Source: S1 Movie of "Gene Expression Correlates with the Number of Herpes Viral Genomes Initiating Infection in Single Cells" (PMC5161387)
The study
The authors built 14 HSV-1 recombinants, each with a different short DNA barcode and the same red fluorescent reporter, and use them to study cell-to-cell variation in viral gene expression and in the number of incoming viral genomes that replicate in a cell.

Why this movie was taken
To follow the reporter in individual cells during infection. Vero cells (green monkey kidney) were infected with an equal mixture of the 14 viruses at a multiplicity of infection of 100. Red is mCherry with a nuclear localisation tag, expressed from the CMV promoter in the viral genome; the authors use it as a proxy for viral gene expression. Blue is NucBlue, a nuclear stain added 15 min before the first image. Single panel, epifluorescence, one image every 10 min for 18 h (109 frames); the exact time after infection of the first frame is not stated. Scale bar 20 µm. The authors note that in several images of each movie both channels dim sharply because of electrical power problems.

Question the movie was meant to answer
How does viral reporter fluorescence in individual cells change over the course of infection, and how do cells compare with one another over time?

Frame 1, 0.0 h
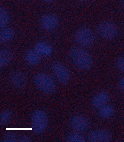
These Vero cells are a monolayer of monkey kidney cells unable to make type I interferon, which leaves them highly permissive to HSV-1. At 100 infectious units per cell, essentially every cell should receive virus. In other work, incoming capsids travel along microtubules to nuclear pores and release their DNA into the nucleus. The host polymerase transcribes these genomes, immediate-early proteins counter host silencing, and replication then multiplies the templates. Here each genome also carries a CMV promoter driving mCherry, whose localisation tag returns the protein to the nucleus after translation in the cytoplasm. Nuclear mCherry therefore reports accumulated viral expression, delayed by translation and fluorophore maturation. The 14 barcodes are invisible here, so the movie tests when each cell starts expressing, how fast and how far.

For now the cells are in a pre-expression state, or at least below detection: NucBlue marks about twenty oval, interphase-like nuclei, some touching in pairs, yet none holds mCherry above the grainy background. The nuclei look intact, with no obvious shrinkage or fragmentation. Viral genomes may already be inside them and even being transcribed, since neither marker shows virions or RNA. The cells look alike in reporter, so any later differences will emerge during filming.

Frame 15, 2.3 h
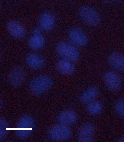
The cells are still in the lag before strong reporter expression, though a few may be starting to leave it. By 2.3 h several nuclei, including two in the central cluster and one near the upper left, carry a slight mCherry tint barely above the grain, which only a continued rise would confirm. If it is real, the first viral transcripts have probably been translated and the tagged protein is being imported. A lag this long is expected, because capsid transport, genome release, translation and fluorophore maturation come first.

NucBlue rises by about half in the typical nucleus, fastest in the first hour and more slowly afterwards, most simply because recently added dye is still entering the nuclei; it need not mean that chromatin is condensing. The cells remain motile: one touching pair of nuclei separates while two central nuclei come into contact, so neighbours are changing within the monolayer. The nuclei stay oval and intact, with no obvious cytopathic change.

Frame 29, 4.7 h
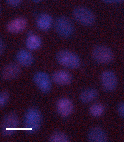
The infected cells have now left the lag, but not together. The upper-left cell and the lower cell of the central cluster are both clearly accumulating nuclear mCherry by about 2.7 h, the lower-central cell by about 3.0 h, and the smaller cell of the lower-right pair by about 3.2 h. The compact cell just below the upper-left one follows at about 3.7 h but climbs so fast that by 4.7 h it ranks third; the upper-left cell is brightest. The continued rise confirms the faint tint suspected at 2.3 h. It is gradual, as expected when a stable protein is made faster than it is lost.

Several neighbours still show little reporter, including one beside a positive central cell, so differences probably arise within each cell rather than from shared surroundings. If infection were purely random, 100 infectious units per cell would vary by only about 10%; genome delivery to the nucleus, silencing or host-cell state are therefore likelier causes, though uneven virus uptake remains possible. In other work, even Vero cells infected together on ice with a similar reporter virus, at a lower dose, began expressing more than 3 h apart (PMC5671993). Positive nuclei stay oval and intact, and cells keep moving, separating the central and lower-right pairs.

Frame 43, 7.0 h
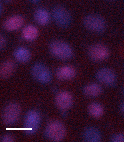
Viral expression is now rising in most of these cells, but at different rates, so starting order does not fix the ranking. The compact cell just below the upper-left one held about three quarters of that neighbour's mCherry at 4.7 h, looking weaker partly because its NucBlue is bright. It climbs steadily and by 7.0 h is the brightest in the field, overtaking its early-starting neighbour, which stops gaining by about 5.8 h. The compact nucleus does not shrink, so this is probably new reporter rather than concentration. The right-hand cell and the lower central-cluster cell also gain, and the upper cell of the lower-right pair more than doubles its signal.

The large central cell rises less, while the cell to its lower left and some at the upper and lower edges remain weak. Steep risers may be adding templates by genome replication or relieving silencing, but faster host transcription or translation would look the same. The plateau of the first starter could mean that its synthesis has slowed to match loss and bleaching. Nuclei remain intact and the cells motile, so strong expression has not yet brought obvious nuclear damage.

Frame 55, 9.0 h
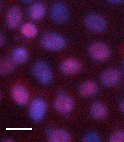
Viral expression is now diverging further: some cells accelerate while others level off or remain low. The lower-left cell was in the lower ranks at 7.0 h, but it climbs steadily from about 7.3 h and by 9.0 h is second only to the compact upper-left cell, which also keeps rising. Its nucleus becomes about a fifth smaller in outline, which may concentrate some mCherry, but the signal more than doubles, too much for that alone. A faint mCherry haze also spreads to one side of this nucleus from about 8.3 h. This is probably cytoplasmic reporter, made faster than it is imported or leaking out, though out-of-focus light may contribute.

The neighbour touching it gains only about a third, again pointing to differences within cells; its strong NucBlue makes it look weaker than it is, since its mCherry is near the middle of the field. The top cell beside the upper-left pair also rises, whereas the early-starting upper-left cell stays on its plateau or dims slightly, perhaps as synthesis slows or its nucleus shifts focus. The cells left of centre and at the upper edge stay low, so they may have fewer active genomes or stronger silencing. Nuclei remain intact.

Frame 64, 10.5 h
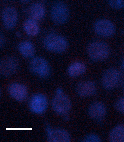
Viral reporter output keeps rising until 10.3 h, most steeply in the cell below the large central one. From about 9.5 h its nuclear mCherry climbs to join the compact upper-left and lower-left cells at the top. This is the lower member of the former central cluster, one of the first to start, so an early starter has accelerated late. Its nucleus also becomes smaller, which may concentrate the reporter, but signal summed over the nucleus and its strengthening haze rises by about half, so total mCherry is increasing too. As in the lower-left cell, synthesis may be outpacing import, or the nucleus may be leaking. Several weaker cells, including the one left of centre, gain only modestly, so the spread persists.

The sudden fall at 10.5 h is probably a fault in mCherry illumination, not loss of viral protein. Every cell, strong or weak, drops to roughly a fifth to a quarter of its value while NucBlue barely changes, and the background falls too, as it did in one frame at 1.3 h. Degradation or leakage would not take the same fraction from every nucleus at once. The three strongest cells still stand out in what remains. The lower-central nucleus now looks teardrop-shaped; its mCherry-poor lobe could be a nuclear protrusion or an overlapping nucleus. I see no nuclear fragmentation.

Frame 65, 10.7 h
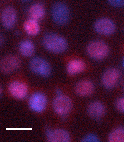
The infected cells come through the interruption with their reporter intact. mCherry returns in every cell to its 10.3 h level or slightly above, which confirms that the fall at 10.5 h was an illumination dip in that channel; NucBlue had hardly changed and now only shows the modest frame-to-frame flicker it has had for hours. Cells could not lose and remake that much mCherry so quickly, since its fluorophore alone takes roughly tens of minutes to mature.

The ranking survives the dip. The compact upper-left cell, the lower-left cell and the one below the large central cell still lead, while cells at the upper and lower edges hold little mCherry. The haze also returns around the latter two leaders, supporting some cytoplasmic reporter.

The lower-central nucleus keeps its mCherry-poor lobe, with a fainter one at the opposite end. A freely mobile nuclear protein should fill a connected protrusion, so this is more likely a weakly expressing nucleus overlapping it, though a sealed-off bleb remains possible. The nuclei otherwise look intact.

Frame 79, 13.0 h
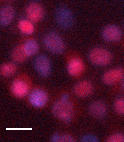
Viral expression keeps accumulating across most of the field. The top cell beside the compact upper-left one and the lower of the right-hand cells rise steadily by about a third, and the upper-right cell, until now among the weaker ones, by more than half. The three leaders still rise as well and the two hazes persist, so the middle ranks scarcely close the gap. mCherry is therefore probably still being made faster than it is lost. The upper-edge cell gains almost nothing and the one left of centre only modestly, so even 13 h of filming has not evened out the population.

The lower-left leader's neighbour is no longer a weak expresser: its mCherry has grown by about a third since 10.7 h and now ranks in the upper third. Its NucBlue also climbs relative to other nuclei, to about twice the typical value, as its outline slowly shrinks, so its chromatin is probably compacting gradually. The lower NucBlue seen in every nucleus at 13.0 h is mostly that stain's shared flicker between frames, with only a slight underlying decline, not virus-driven chromatin loss.

The left-edge cell, faint in NucBlue, meets the small cell beside it and their nuclei partly overlap from about 11.5 h. NucBlue still shows two distinct nuclei, so fusion need not be involved, and overlap of this kind could explain the lower-central lobe.

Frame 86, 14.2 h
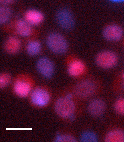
The compact upper-left cell, a leader until now, abruptly loses its grip on nuclear mCherry. Its nucleus is still bright at 13.2 h, drops by about a quarter within ten minutes and by 13.5 h has lost about 40% of its 13.0 h value. The reporter's footprint almost doubles as a haze spreads around the nucleus, while the NucBlue outline stays the same size and mCherry summed over the cell falls much less. Reporter has therefore mostly moved, not vanished, and focus loss is unlikely. This is too fast for falling synthesis or ordinary turnover; it has probably escaped through a ruptured or leaky nuclear envelope, perhaps as the cell begins to die. The upper cell of the lower-right pair does the same slightly earlier, losing about a third of its nuclear signal between 13.0 and 13.2 h into a broad haze. From here, nuclear brightness alone can understate a cell's accumulated expression.

The top cell meanwhile shrinks its nucleus and brightens, abruptly after 13.5 h. NucBlue intensifies there too by 14.2 h, so compaction probably contributes alongside any new synthesis. The overlapping left-hand nuclei separate, the left one carrying about half as much mCherry again as the small one, which argues against fusion because shared cytoplasm should supply both. Weak expressers stay weak, with intact nuclei.

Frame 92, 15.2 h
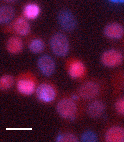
The top cell's nucleus is now contracting into a small, round, dense body, while expression in most other cells has nearly plateaued. Its outline has shrunk to under two thirds of its 13 h area, and its NucBlue signal rises to nearly three times the typical nucleus, beyond the flicker they share, so its chromatin is probably condensing, as in a dying or badly stressed cell, although rounding up could add to the effect. Compaction would concentrate mCherry too, so its extra brightness need not mean faster viral expression; much of the nucleus is also at the display ceiling, so further gains would be hidden. Unlike the compact upper-left cell beside it, this nucleus shows no obvious haze, suggesting that it still retains the reporter as it shrinks.

The compact upper-left cell does not regain its former nuclear mCherry and stays spread into its haze, which fits a loss of retention rather than a one-frame focus shift. The lower-left cell and the one below the large central cell stay bright within their hazes, so cytoplasmic reporter can coexist with a strongly labelled nucleus. At the upper edge of the field lies a nucleus very bright in NucBlue with almost no mCherry, probably condensed, in a cell that either never expressed much or has already lost its reporter. The lower-central nucleus shifts relative to its upper lobe, now a small body at its edge; this favours an overlapping nucleus or detached fragment over a fixed protrusion.

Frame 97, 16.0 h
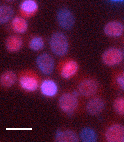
The neighbour of the lower-left leader now condenses its nucleus abruptly. A dense NucBlue patch is present through 15.7 h, then within ten minutes the whole nucleus becomes smaller, round and evenly bright, and it is still so at 16.0 h. This resembles pyknosis in a dying cell, at the end of hours of slower compaction. A rise in mCherry with the contraction fits concentration of existing protein. The cell carried roughly two thirds of the leader's mCherry, well above the weakest cells, so collapse does not need the highest reporter level but says nothing about low expressers; nor can the reporter reveal other viral genes or stress responses.

The top cell keeps its condensed nucleus, but at 16.0 h mCherry forms a crescent outside it and the nuclear signal falls by about a quarter. This suggests sudden leakage, though it rests on one frame, in which NucBlue is brighter in most cells.

The compact upper-left cell regains nuclear mCherry from about 15.3 h, rising by about 40% by 15.7 h. The reporter's footprint shrinks back to that of the nucleus and the surrounding haze weakens, while the NucBlue outline hardly changes, so this looks like reporter returning to the nucleus more than nuclear compaction. Envelope repair with re-import would do this; in other cells, tagged mCherry re-accumulates in the nucleus when ruptures are resealed (PMC8657813). Refocusing may contribute.

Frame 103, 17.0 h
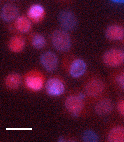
The cell below the large central one, a reporter leader since about 10 h, now loses its mCherry and is probably dying by lysis. The nucleus first dims slightly at 16.0-16.2 h. At 16.3 h it narrows, its haze drops sharply and its NucBlue doubles relative to other nuclei, all within ten minutes, which fits a plasma membrane that has just become leaky and admits more dye, with compaction adding to the brightness. The nucleus then drains to about half by 16.7 h and about a third by 17.0 h, spreading into a broad pale disc wider than the nucleus. Summed over the cell, mCherry has halved, so it is leaving the cell gradually as well as passing through a leaky nuclear envelope. NucBlue settles into a rim by 16.8 h, suggesting chromatin pushed to the nuclear edge. In other work on Vero cells, HSV-1 replication compartments do this from about 4 h after infection (PMC6832731); a rim that becomes obvious only as the cell drains could equally come from necrosis.

The lower-left leader keeps its mCherry and haze, so high expression does not fix the time of death. Its condensed neighbour widens again, with patchy chromatin and less mCherry, so its contraction was not a stable end state. The top cell's mCherry crescent persists, supporting leakage, but its nucleus still retains much reporter. The left-hand cell that earlier overlapped its neighbour still gains slowly, so not every cell has stopped accumulating reporter.

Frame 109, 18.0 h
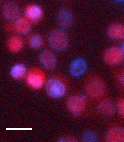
The lower-left leader's other neighbour, at its outer side, now begins nuclear collapse. A small dense NucBlue spot, already visible for more than an hour, gives way to a more than twofold rise across the nucleus between 17.0 and 17.2 h, beyond the shared flicker, and by 18.0 h the nucleus has tightened into a small, bright body. This is probably chromatin condensation, perhaps with extra dye entry, in a dying or stressed cell; mCherry remains inside, so the envelope has not obviously failed.

The cell below the large central one goes on losing mCherry, halving roughly every half hour, to about a tenth of its 16.0 h total by 18.0 h, leaving a patchy, NucBlue-positive nucleus. This strengthens the case for lysis through a persistently leaky membrane. The compact upper-left cell slips back: its nuclear mCherry falls by about a quarter from 16.5 to 17.3 h while its haze strengthens and its NucBlue outline holds, so any resealing of its nuclear envelope did not last. In the top cell, mCherry now wraps further around the condensed nucleus, consistent with a leaky envelope but a still-intact plasma membrane.

The lower-left leader stays bright and the left-hand cell keeps gaining, reaching third place, while the upper-edge and lower-edge cells remain weak. After 18 h, these cells still differ widely in onset, rate, final reporter level and fate, and cell damage increasingly blurs the link between brightness and past viral expression.

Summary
HSV-1 delivers its DNA to the nucleus, where host polymerase transcribes it. Here the viral genome also encodes nuclear-tagged mCherry, so a nucleus brightens as viral-genome expression accumulates. At 0 h no Vero nucleus shows reporter above background. Faint signal near 2.3 h becomes a clear rise in the first cells by about 2.7-3.2 h, and others follow over several hours. From 5 to 10 h the rates diverge: the first starter levels off by about 6 h, the compact upper-left and lower-left cells overtake it, and the cell below the large central one, an early starter, accelerates late. Differences in active templates, silencing or host state are probable causes. The dip at 10.5 h is an illumination fault in the mCherry channel that reverses by 10.7 h. Most cells approach a plateau by about 15 h, while a few stay weak and one on the left keeps gaining. From 13 h damage intervenes: nuclei leak mCherry, as in the compact upper-left cell, or condense, as in the top cell. The leader below the large central cell drains from 16.3 h, probably by lysis. NucBlue differs between cells and flickers from frame to frame, so colour balance is an imperfect guide to expression.

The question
The movie answers this partly. It clearly shows a lag, then asynchronous rises, different slopes and changing ranks: no reporter at 0 h, a graded spread at 7.0 h, three leaders beside cells with little reporter at 10.7 h, and persistent differences at 15.2 and 18.0 h. Late trajectories include plateau, loss, partial recovery and continued gain, and early onset does not predict the highest level. It does not give the time since infection, the cause of the variation, the number of replicating genomes or the barcodes present. About twenty cells, some leaving the field, are too few for a distribution, and leakage, compaction and display saturation of the brightest nuclei make late brightness a poor measure of expression.

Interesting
1. The compact upper-left cell loses nuclear mCherry at about 13.2-13.5 h, regains much of it by 15.7 h and slips again by 17.3 h, while its NucBlue outline stays the same size and its haze changes in the opposite direction. This could be envelope rupture, resealing and re-rupture; my confidence is moderate because focus may also shift. In other cells, tagged mCherry returns to the nucleus after such repair (PMC8657813). Confocal imaging with a lamin marker and an ESCRT-III reporter would test it.

2. The strong expresser below the large central cell loses its haze and doubles its NucBlue within ten minutes at 16.3 h, then drains to about a tenth of its mCherry by 18.0 h while NucBlue becomes rim-like. Lysis is likely; whether the rim reflects viral replication compartments or necrosis is uncertain. A membrane-impermeant dye plus labelled ICP8 would separate these.

3. Both neighbours of the lower-left leader undergo nuclear condensation, at about 15.8 and 17.2 h, with less mCherry than the leader, which stays bright. Neither is a weak expresser: both rank in the upper third before 15 h. Local death signalling or independent viral damage is possible, but two cells may be coincidence and one nucleus later widens. In the companion movie at multiplicity 10, two nuclei with much less reporter than a bright neighbour also condense, so strong reporter expression is probably not required. Caspase and MLKL reporters or inhibitors, with spatial statistics over many fields, would test this.

